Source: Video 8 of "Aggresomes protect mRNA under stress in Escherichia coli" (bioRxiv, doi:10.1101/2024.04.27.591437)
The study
The authors use live-cell imaging, polymer physics modelling and transcriptomics to study how bacterial aggresomes, protein-rich membraneless bodies described earlier in ATP-depleted E. coli, relate to mRNA during stress.

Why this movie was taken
It is one of a set (Videos 5-8) following individual transcripts in live cells exposed to sodium arsenite, which lowers cellular ATP. By the order of the set this one is probably mukF mRNA (the others being nuoJ, nlpE and glpK), but the file has no label to confirm it. The transcript carries an 8-Pepper RNA aptamer tag made fluorescent by the dye HBC530 (cyan). HslU-mCherry, the aggresome marker protein, is magenta; where both signals are strong the overlay looks white. Imaging is by time-resolved structured illumination microscopy. A single panel shows one cell, its body outlined by a yellow dashed line. There are 7 frames; no clock or scale bar is visible in the frames supplied, and the frame interval of this file is not stated.

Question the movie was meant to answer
How are the tagged mRNA and HslU distributed in the cell over time under arsenite, and how do the two distributions compare?

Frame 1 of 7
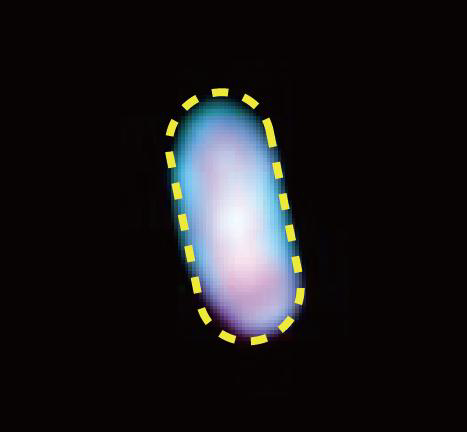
This is one E. coli cell whose cytoplasm carries two reporters: HslU-mCherry, the ATPase partner of the HslV protease and the aggresome marker, and an mRNA (probably mukF) tagged with Pepper aptamers that make HBC530 fluoresce. In a well-energised cell, ribosomes translate transcripts, nucleases degrade them within minutes, and metabolic activity and ATP-dependent chaperones help keep the crowded cytoplasm fluid and its proteins soluble. Arsenite attacks thiols, including the lipoyl groups of pyruvate dehydrogenase, and so lowers ATP. Earlier work shows that ATP-depleted E. coli gather proteins into aggresomes; the test here is whether this transcript joins them or stays outside.

At this point neither molecule has condensed into a distinct body. Both fill most of the cytoplasm and overlap most strongly near mid-cell, where the cell is also thick, so that overlap alone does not show binding. The mixture is uneven: HslU is relatively richer toward one pole, while RNA signal dominates along the flanks and at the opposite pole. The HslU-rich zone is broad and soft-edged, perhaps an early accumulation or simply uneven dispersed protein. The cell therefore looks to be in a pre-aggresome or very early state, though the time since arsenite addition is not given.

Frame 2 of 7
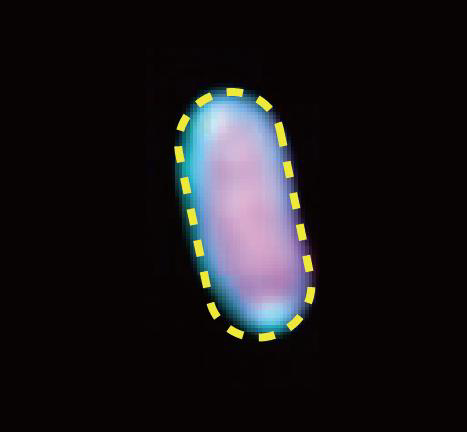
The transcript and HslU have become more separated along the cell, with RNA now favouring the ends and HslU the middle. The shared mid-cell peak is gone. RNA signal has strengthened at both poles, strongly at one and only slightly at the other, and persists along one flank, while HslU dominates a long, diffuse central zone. Because the poles gained RNA signal as the middle lost it, redistribution is more likely than uniform RNA decay or dye bleaching, though local turnover could contribute.

HslU has also filled in the end where it was sparse, the same end that gained most RNA, and has thinned at the other. Some of the polar gain could therefore be a shift or tilt of the whole cell rather than movement of RNA alone.

A probable cause of the separation is the nucleoid: in E. coli, DNA tends to exclude large RNA-ribosome complexes (polysomes), while free ribosomal subunits can still enter [PMC4488752]. DNA is not labelled here, so this is a guess. The one-sided flank could partly reflect channel misalignment, but that would not enrich RNA at both ends.

HslU's earlier bias toward one pole has gone instead of sharpening into a focus, which favours uneven dispersed protein over a nascent aggresome. The small overlap near the opposite pole to the stronger RNA cap is the only candidate for early co-accumulation.

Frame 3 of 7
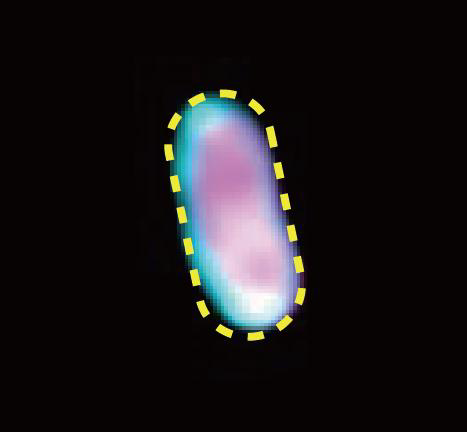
HslU and the transcript are now concentrating together at one pole, the same pole where the previous note saw a small overlap. That patch has become the brightest part of the cell, with both reporters strong, so the simple split of RNA at the ends and HslU in the middle no longer holds there. It is the best candidate so far for an early aggresome, although it is still broad and blends into the cytoplasm.

The cell has also become asymmetric. RNA signal has risen through the half next to this pole, while in the other half it has thinned over a broad HslU-rich zone and persists at the far pole and along one flank. Transcript has probably shifted along the cell, though local decay could contribute.

Aggregates in E. coli often settle at poles because the nucleoid leaves space there. Shared exclusion could therefore bring RNA and HslU together without binding, and saturation may exaggerate their overlap.

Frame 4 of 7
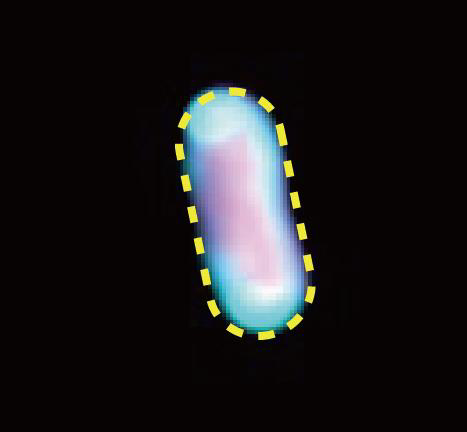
The transcript has spread back into the half of the cell it had thinned from, and RNA-rich caps now occupy both poles around a central HslU-rich zone. This return makes local decay a weaker explanation for the earlier thinning; mobile RNA is more likely, although new transcription or changes in dye signal could contribute. The pattern again fits polar exclusion by an unlabelled nucleoid, which remains a guess.

RNA along the sides has switched flanks in this half, so a fixed channel offset cannot explain it. Cell movement between the two exposures still could.

The candidate aggresome persists near its pole but has not rounded up. Its brightest overlap now lies where HslU meets the RNA cap, while the pole tip is mainly RNA, so it may be only a border where two diffuse pools mix. HslU may also overlap RNA in the opposite cap, but RNA signal this strong looks pale in the overlay by itself, so how much HslU lies there is uncertain.

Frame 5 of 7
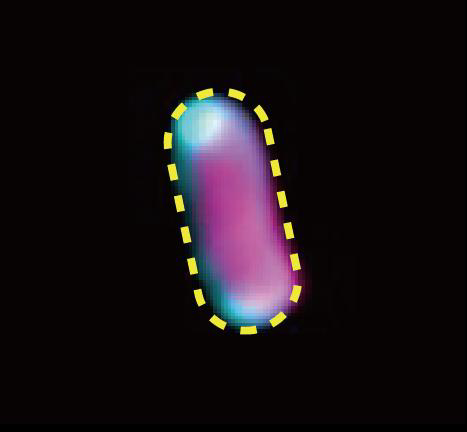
The transcript has largely cleared from the cell body and is now concentrated in a compact patch on one side of a pole, with a smaller cap at the other. HslU still fills the long middle region without forming a focus. Neither cap brightened or grew enough to account for the RNA signal lost, so redistribution alone, favoured earlier, is not a sufficient explanation here. RNA decay, dye loss or bleaching, or a focus change probably contributes; HslU also looks somewhat dimmer.

The earlier aggresome candidate has faded to a thin overlap beside the smaller cap, which favours a transient mixing border over a stable condensate. The strongest overlap is now in the opposite polar patch, mainly on the side facing HslU, and RNA dominates its outer side. This patch could be RNA retained with some HslU, or RNA held at the pole by the unlabelled nucleoid. RNA now fringes one flank and HslU the other along the cell's length, so movement between exposures may distort that overlap.

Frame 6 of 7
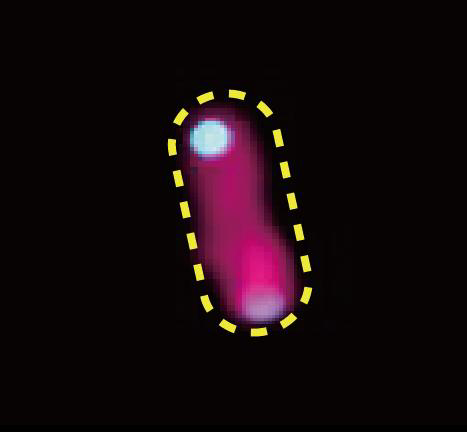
The transcript has now condensed into a discrete round body near one pole, about 15% of the cell's length across and the clearest aggresome candidate so far. It sits where the lopsided RNA patch was. Its sharp, round outline, set in from the pole tip, suggests a cohesive condensate. Nucleoid exclusion may have helped position it but would not alone produce this shape, so simple retention at the pole is now less likely.

HslU overlaps this body but has not clearly concentrated in it: its level there looks no higher than before and close to that of the nearby cytoplasm, where much HslU remains diffuse. RNA signal has almost vanished from the cytoplasm and flanks, so the transcript is confined while the protein is not. Recruitment into the body and decay or dye loss outside it could both contribute; altered display contrast may exaggerate the clearing. Lower ATP probably favours assembly by reducing protein solubility.

A second, weaker RNA focus of similar size has formed near the opposite pole, at the polar end of a broad zone where HslU is now strongest in the cell. This RNA focus is compact although the HslU around it has no defined boundary, which again suggests that the transcript is gathering ahead of the marker protein and that this is a second assembly site.

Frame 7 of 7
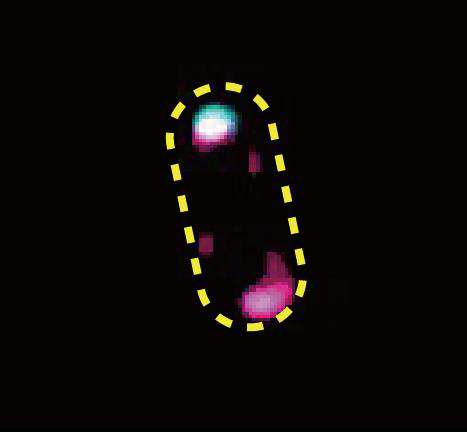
HslU has now joined the transcript in two bodies near opposite poles and has disappeared from the dispersed cytoplasm. In the first body, which already held the transcript, HslU is now strong as well, so the marker becomes clearly concentrated there only at this stage. The broad HslU-rich zone in the second half has drawn into a bounded body with a short tail around the RNA focus already present, supporting a second assembly site. The transcript cleared from the cytoplasm first and HslU afterwards. The HslU that left the cytoplasm far exceeds any visible gain in the bodies, so part of the near-black cell middle probably reflects signal loss, contrast scaling or background removal; saturation could hide some of the gain.

The bodies differ in composition: the first is rich in both molecules, while the second is mostly HslU with weaker RNA inside. In the first, RNA extends toward the pole and HslU toward mid-cell, whereas in the second the RNA lies mainly to one side of the HslU. A uniform channel shift cannot explain both; internal layering or movement of the bodies could.

Two faint HslU spots along the flanks carry little RNA and may be small assemblies that have not fused, or remnants of dispersed protein left by background removal. Thus HslU can gather without much of this transcript, whereas most remaining RNA lies in the HslU-containing bodies, apart from the poleward rim of the first, which holds little HslU. Sequestration might shield mRNA from nucleases, but this movie does not test that.

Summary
Arsenite lowers ATP in *E. coli*, and ATP-depleted cells are known to gather proteins into aggresomes. The movie gives no clock, so times are frame numbers. In frame 1 the tagged transcript (probably mukF) and HslU both fill the cytoplasm, overlapping most at mid-cell. Over frames 2-4 they partly separate: RNA favours the poles and shifting flanks, HslU the centre, with a broad overlap near one pole in frames 3-4. An unlabelled nucleoid excluding RNA probably contributes. By frame 5 RNA has left most of the cell body for a lopsided patch at the opposite pole. In frame 6 that site holds a discrete round RNA body and a weaker RNA focus sits near the other pole, while HslU remains mostly dispersed and is not clearly enriched in the first body. By frame 7 HslU is concentrated with the RNA in two polar bodies, its dispersed pool has largely disappeared, and two small, RNA-poor HslU spots remain. Condensation probably combined with RNA decay or dye loss. HslU signal also fell more than the bodies visibly gained, so contrast scaling or background removal may exaggerate the cleared cytoplasm.

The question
The two molecules go from dispersed and only partly overlapping (frames 1-4), through an RNA-first stage (frames 5-6), to shared polar bodies (frame 7). Their distributions converge without becoming identical. Most remaining RNA lies in the HslU-containing bodies, apart from a poleward rim on the first; some HslU has little RNA, and the first body is much richer in RNA than the second. The movie therefore answers the distribution question clearly for this cell, but only partly shows whether the transcript is recruited into aggresomes. The set's other movies help: Videos 5-7 also end in compact RNA and HslU bodies, while Video 9, a different transcript (probably dps), keeps dispersed and roughly steady RNA signal. This argues against the tag or dye alone causing foci, although Video 9 shows no HslU. One cell and possible contrast rescaling still leave open recruitment versus loss of RNA outside the bodies. Transcript identity is inferred, and protection of the mRNA is untested.

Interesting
First, RNA became confined before HslU (frames 5-6, then 7), and the first round body was RNA-rich before HslU was clearly enriched in it. Video 5 shows the same order, with a round polar RNA patch while HslU is still dispersed. RNA might help seed the body, HslU might join bodies built from other proteins, or dispersed RNA may simply be lost sooner. Confidence in the order is moderate to good, in seeding low. Fixed-contrast, faster imaging with a second aggresome protein, rifampicin to block new transcription, and RNase-mutant cells would help separate these.

Second, the bodies differ in composition. The second formed near the pole where overlap appeared in frames 3-4 and faded in frame 5, yet holds less RNA, already so in frame 6. RNA may have been depleted before it matured, or the poles may differ in age. The difference is clear here; its cause is a guess. Tracking pole age and measuring both signals per body in many cells would test it.

Third, in frame 7 the first body has RNA poleward and HslU toward mid-cell, and the second has RNA to one side and an HslU tail. RNA also lies poleward of HslU at one pole in Videos 5 and 6, pointing in a different direction in the image, so a fixed camera offset is unlikely. It is not seen at every pole, and movement between exposures could mimic layering. Confidence is low; simultaneous two-colour imaging, swapped fluorophores and FRAP would test it.

